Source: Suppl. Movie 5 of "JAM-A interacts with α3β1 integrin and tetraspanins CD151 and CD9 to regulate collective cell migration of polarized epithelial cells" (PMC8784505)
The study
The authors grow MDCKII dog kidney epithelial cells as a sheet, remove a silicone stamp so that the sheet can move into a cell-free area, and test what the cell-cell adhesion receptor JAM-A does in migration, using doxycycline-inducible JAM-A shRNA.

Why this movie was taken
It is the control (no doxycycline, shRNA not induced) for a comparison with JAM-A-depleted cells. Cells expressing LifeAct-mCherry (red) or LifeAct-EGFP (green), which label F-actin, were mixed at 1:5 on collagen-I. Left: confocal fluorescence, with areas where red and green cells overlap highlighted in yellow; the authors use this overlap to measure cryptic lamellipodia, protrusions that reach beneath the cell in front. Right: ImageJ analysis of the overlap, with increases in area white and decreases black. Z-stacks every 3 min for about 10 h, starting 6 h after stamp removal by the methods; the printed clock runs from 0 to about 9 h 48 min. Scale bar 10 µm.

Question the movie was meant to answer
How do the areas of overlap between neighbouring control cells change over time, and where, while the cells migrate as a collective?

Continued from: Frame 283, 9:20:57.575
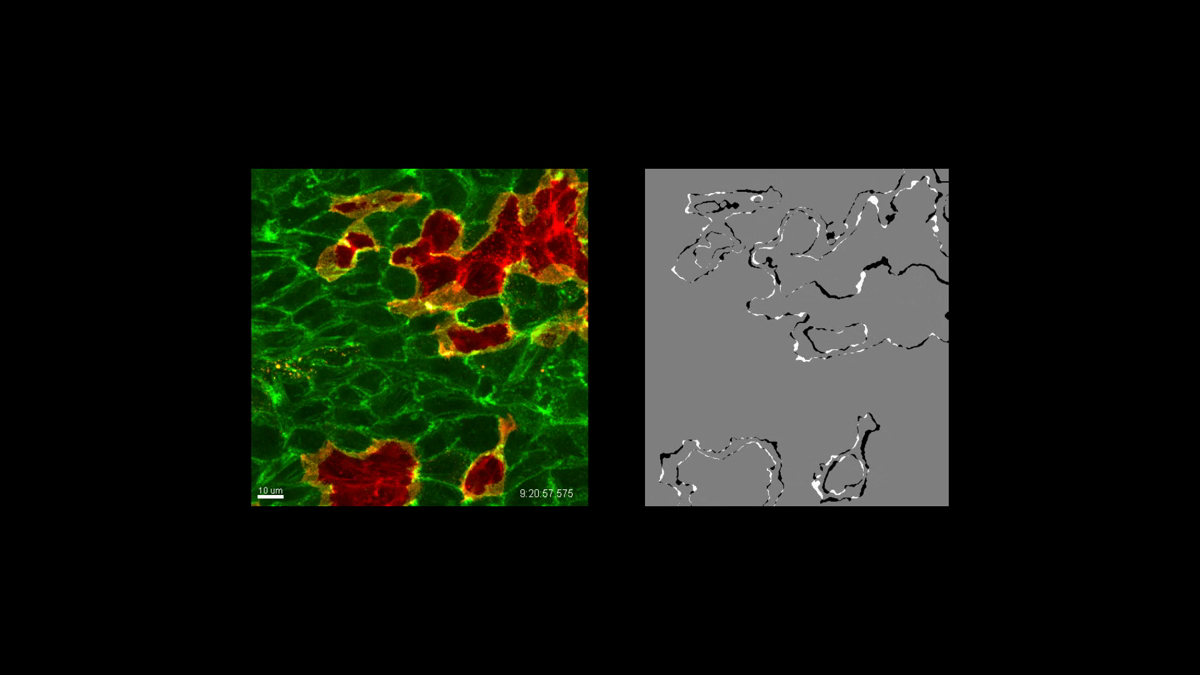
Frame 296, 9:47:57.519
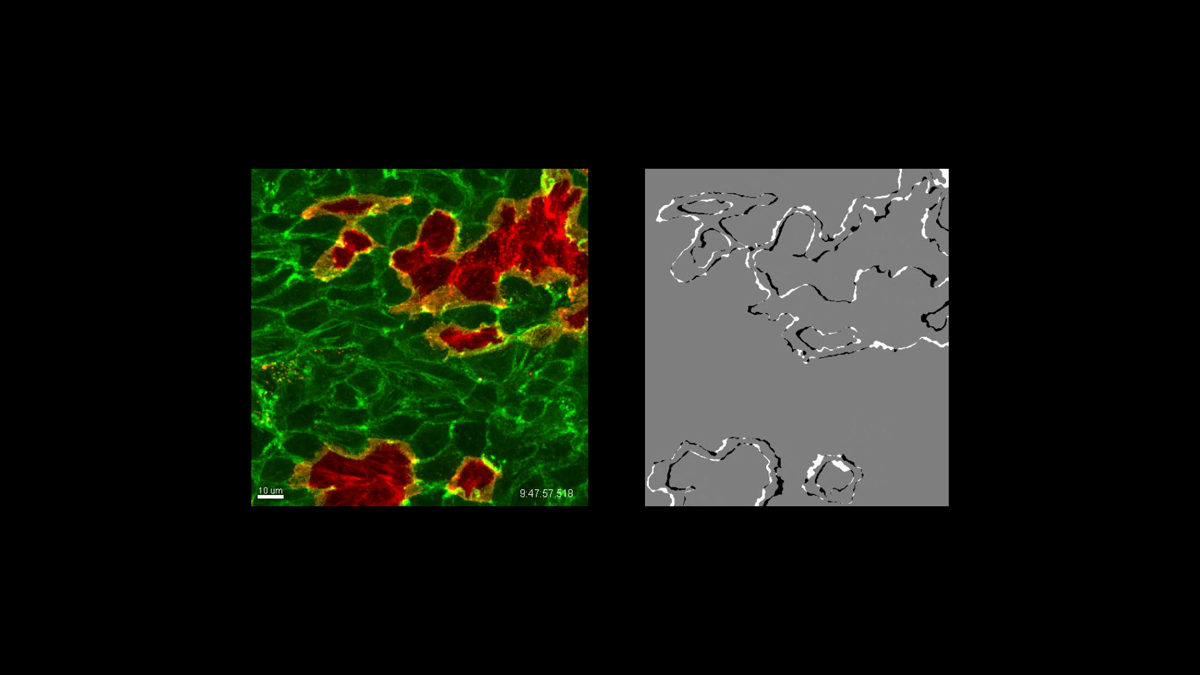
The small mCherry follower behind the lower cluster releases its sideways contact. Its tether's fan-shaped end collapses first, while the tip stays almost fixed until about 9:33. The remaining strand then shortens, is a stub by 9:42 and is gone by 9:48, leaving a compact cell ringed by overlap. This supports my view that the tip was anchored; tension or contractility probably broke its hold.

The elongated cell behind the upper small follower advances its front about 10 µm, fairly steadily and fastest after 9:30, while its rear follows by only about 3 µm. The small follower and neighbouring cluster barely move, whereas the straight cell's front gains about 5 µm, so reach remains uncoordinated between followers. The EGFP sheet around them slows to about 6 µm/h, roughly half its earlier pace; nothing here shows why.

Several EGFP cells briefly form bright F-actin rings, conspicuous from 9:42 to 9:45 and largely faded by 9:48. These are possibly circular dorsal ruffles, although apical actin remodelling could look similar. Surrounding borders stay closed, so contacts turn over without visibly breaking the sheet.

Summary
MDCKII cells migrate as a sheet by pulling on collagen while F-actin-lined junctions keep neighbours coupled; here the EGFP cells advance at about 9–17 µm/h for nine hours, then slow to about 6 µm/h. At 0:00 a thick actin bundle lines the concave margin. A small lamellipodium breaks out at about 1:27–1:57, broad ones replace part of the bundle from about 2:24, a new bundle lines that edge by 3:00, and the last visible open space is gone by 4:30. The mCherry follower behind this edge begins with angular extensions on several sides. By 1:12 it has lost its rear tail, then builds and abandons fronts until, from about 3:24, broad lamellipodia face the gap. Its front advances past the EGFP cell ahead at 3:50–3:54, while its stretched tail moves in steps, probably as attachments yield.

After 5:05, followers further back keep moving toward the gap at unequal speeds. Their fronts alternate between pointed and broad, and sideways contacts become strands that vanish by 7:33, soon after 7:48, and by 9:48. EGFP borders stay closed throughout, so cells change contacts without visibly breaking the sheet.

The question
The movie answers this partly. Control overlap forms a changing rim around mCherry cells. For the tracked follower it falls from about 430 to 290 µm² by 1:12, then rises to about 760 µm² at 3:12. Gains lie mainly on gap-facing sides and losses at the rear (3:30, 5:06), but the overlap itself is mostly rearward at 1:57–2:42, balanced at 3:12–3:30 and clearly forward only at 3:48. Sideways lobes last from minutes to over an hour. Much of the thin gain and loss is whole-cell translocation; real protrusion is clearest at 3:24–4:12, and real withdrawal at 3:36–3:42 and 9:33–9:48.

The analysis scores change over the 6 min after each image. It crops the front near the field edge, reclassifies encircled EGFP cells (6:30, 8:27, 9:12) and cannot score overlap between same-reporter cells. The projection does not show which cell lies beneath. With no depleted cells here, JAM-A's role remains untested.

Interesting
Followers repeatedly replace one front with another, and a displaced front can become a trailing tether (1:57–3:12, 6:42–7:48). Competition for actin assembly plus slow adhesion release could explain this. I am confident of the sequence, but not the mechanism. A Rac biosensor with labelled paxillin, plus local photoactivation of Rac, would test it.

Overlap can spread without faster travel: the upper small cell broadens its overlap around a centre that halves at 7:54–8:33 yet nets 2–3 µm, and the centre later reopens. The cell behind it does the same slightly earlier, and both take a two-lobed shape with EGFP F-actin at the waist. Neighbours may cover them, or their own thin rims may spread. I am fairly confident of the mismatch in these two cells. Side-view stacks with a basal membrane label, and overlap measured against speed in many cells, would distinguish these.

Some EGFP cells carry mCherry puncta that persist for hours and travel with them. They could be material taken up from neighbours or debris, but autofluorescence is possible; confidence is low. EGFP-only cultures and lysosomal markers would test this.

